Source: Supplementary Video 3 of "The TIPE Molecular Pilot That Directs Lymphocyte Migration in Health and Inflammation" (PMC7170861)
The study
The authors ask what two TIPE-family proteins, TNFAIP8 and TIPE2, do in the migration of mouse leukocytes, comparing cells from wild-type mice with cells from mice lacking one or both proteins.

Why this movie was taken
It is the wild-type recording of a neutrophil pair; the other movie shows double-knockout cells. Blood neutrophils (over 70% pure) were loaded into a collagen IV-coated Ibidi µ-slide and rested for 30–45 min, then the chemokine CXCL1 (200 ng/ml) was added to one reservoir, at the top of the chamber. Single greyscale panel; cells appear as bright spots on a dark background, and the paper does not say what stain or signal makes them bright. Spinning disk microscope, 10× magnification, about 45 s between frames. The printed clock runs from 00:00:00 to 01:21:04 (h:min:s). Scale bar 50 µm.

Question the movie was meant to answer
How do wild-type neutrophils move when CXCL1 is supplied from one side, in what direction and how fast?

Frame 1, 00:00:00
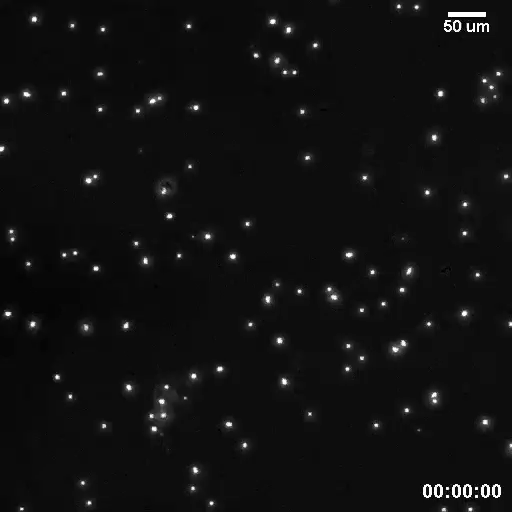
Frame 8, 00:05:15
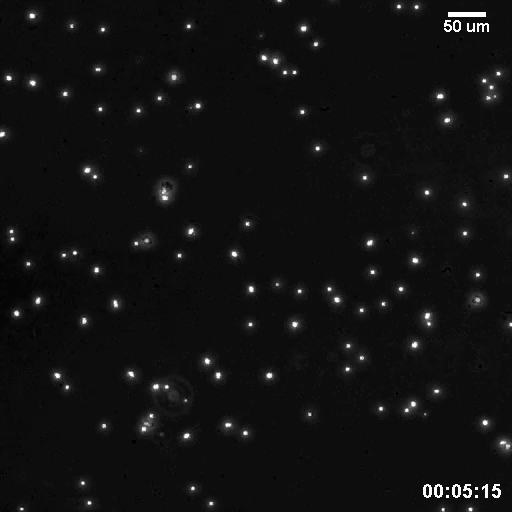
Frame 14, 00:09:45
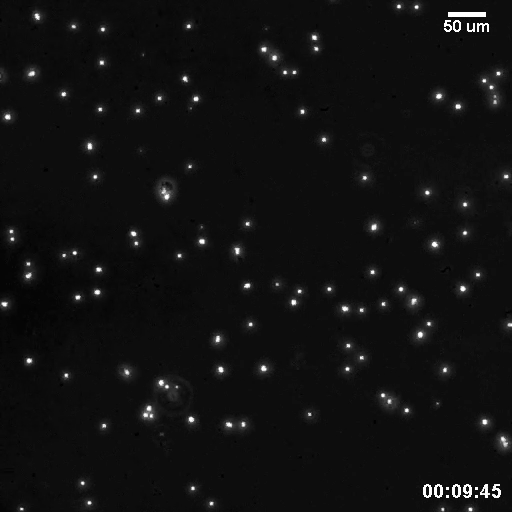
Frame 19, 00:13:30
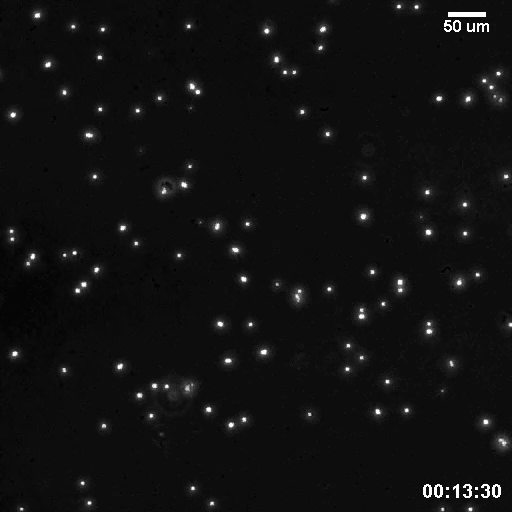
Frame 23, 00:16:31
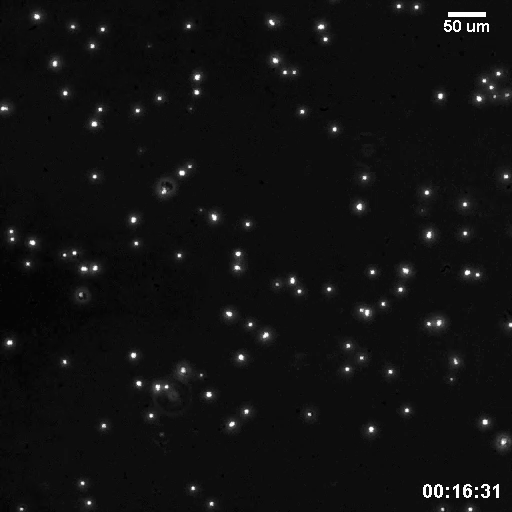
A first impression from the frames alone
Bodies without persistent steps rise toward the CXCL1 reservoir as fast as the neutrophils climb. Seen: small cells and tiny spots rise at about 2-4.5 µm/min with no step persistence, and one tiny spot gains roughly 240 µm. Bright crawlers average about 2.4 µm/min of net climb. Attached cells stay fixed, so this is not stage drift. Inference: slow flow, or a solute-gradient effect such as diffusiophoresis, carries unattached bodies toward the source. The upward bias of the crawlers then does not by itself prove chemotaxis. The background mentions no flow, and the companion knockout recording reportedly lacks this rise.

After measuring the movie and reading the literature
Debris and neutrophils drift together toward the chemokine
In the one wild-type neutrophil movie, loose specks and small non-crawling cells (12 of 12 in the strict set) drift toward the chemokine side about as fast as the neutrophils, while in the companion mutant movie loose bodies do not, so slow fluid flow could explain part or all of the apparent wild-type chemotaxis.

Neutrophils placed below a CXCL1 reservoir are expected to crawl upward. In this one wild-type movie 39 of 42 do, at 2.6 µm/min. The question was whether things that cannot crawl do the same. No beads, fixed cells or second wild-type recording exist to test the cause.

The rise of loose bodies is real. Immobile cells hold still (0.03 µm/min; registration within 0.15 px). Small bodies, picked by brightness and displacement, show no memory from step to step and spread like Brownian particles, yet 12 of 12 in the strict set rise, at 2.75±0.34 µm/min. Looser cuts give 1.6 to 3.1. One speck climbs 242 µm. Specks and small cells nearby travel in parallel. The drift is steady for 80 minutes and fans outward in a way compatible with incompressible flow. In the double-knockout movie only 24 of 84 small bodies move up, with a slight net descent. Flow in one chamber is the simplest reading; phoresis should have appeared in both. The chamber's designers warn that reservoir bubbles drive flow through the observation area. The origin here is not seen.

Whether the flow carries the neutrophils is undecided. For: the small-body field predicts their mean climb (2.73 against 2.60); they move faster upward than downward by 1.89 µm/min, as knockout tracks plus drift would (1.74), and knockout cells show no such difference; climb does not grow with a cell's own sideways speed; and subtracting the drift takes directionality from 0.73 to roughly zero. Against: gripping cells should resist flow; crawlers near loose bodies climb less than them (2.37 against 3.07); their climb does not follow the field's vertical trend; they also crawl faster than knockout cells after the mean is removed; adding drift to knockout tracks overshoots (0.91); and a speed-matched test of step distributions cannot tell carriage from biased heading. I put the two at about even.

The paper reports 0.62 against 0.04 directionality and attributes the loss to TIPE deficiency (Supplementary Fig. 1e). The passages read and the video legends mention no drift correction or flow. Its no-chemokine T-cell control has non-zero directionality in both genotypes. The wild-type T-cell movie has a weaker passive drift than its cells' own movement, and transwell data are untouched.

So: the observation is confirmed, flow is well supported for loose bodies, diffusiophoresis is disfavoured, and carriage of neutrophils remains a live, unproven reading. It is a known chamber artefact in a new place. Beads in both chambers would settle it.

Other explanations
1. True chemotaxis supplies most of the neutrophils' climb, alongside a passive drift of similar size. For: persistence, gripping, crawlers near passive bodies slower than them, no vertical match to the field, heading-bias model fits equally once speed-matched. Against: up/down speed asymmetry, near-zero residual directionality. About 45%. It cannot explain the specks.

2. Diffusiophoresis or diffusio-osmosis. For: size-independent drift toward the source. Against: absent in the DKO chamber with the same nominal chemokine; steady for 80 min. About 8%; untested directly.

3. Small bodies are weakly motile chemotactic leukocytes. For: neutrophil purity only >70%. Against: no step persistence, near-linear MSD, and specks drift equally. About 4%.

4. Tilt or sedimentation along the floor. Against: should depend on size; fanned field not expected. About 3%.

5. Stage drift, tracking or compression artefact. Against: registration, fixed tracks, and no rise in DKO with the same pipeline. Under 1%.

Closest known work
Nearest: PMC3118187 (opened), the µ-Slide Chemotaxis paper. Same: this chamber family, and the warning that reservoir air bubbles expand and shrink and induce flow through the 140 nl observation area, and that plugs prevent evaporation flow. Differs: in the passages read, no tracking of loose bodies and no effect on directionality; it says no flow appears without applied pressure. Left as new: a measured passive drift in this published recording, about equal to the neutrophils' climb and absent in the paired mutant recording.

PMC7231302 (opened): flow-free chamber for Jurkat chemotaxis; same concern, different device; no passive-body test in the passages read.

PMC3001854 (opened): bridge-chamber gap said to be too small for flow; no tracer analysis in the passages read.

PMC8695405 (opened): later TIPE paper on lung T cells; no drift treatment in the passages read.

PMC3212573 (abstract only): amoeboid walking, gliding and swimming.
PMC9933534 (abstract only): diffusiophoresis and diffusio-osmosis in dead-end channels.
Searches 20-22, 27-29, 31-33 showed no reanalysis of these movies.

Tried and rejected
- First tracking summary crashed on invalid detections; fixed in a check.
- Step-distribution comparison: in a check DKO-plus-drift looked better than biased headings (KS 0.07 against 0.16), but that heading model used the slower DKO speeds. Matched for speed and resampled by track, they tie (0.086 against 0.090, 59%). Withdrawn as evidence.
- Adding the drift to DKO tracks gives directionality 0.91, above the WT 0.73: it overshoots, so full carriage of all crawlers is not an exact match.
- Vertical variation of the field against crawler climb: slope 0.02, no support.
- Shared temporal fluctuation of small bodies: vertical 0.16±0.05, sideways -0.03±0.06; pairs not independent, not relied on.
- Excluding rest episodes changes crawler drift little (2.65 µm/min).
- Faint detections flickering on fixed objects lower the passive mean when admitted.
- T-cell WT movie as a clean control: few small bodies, partial drift only.

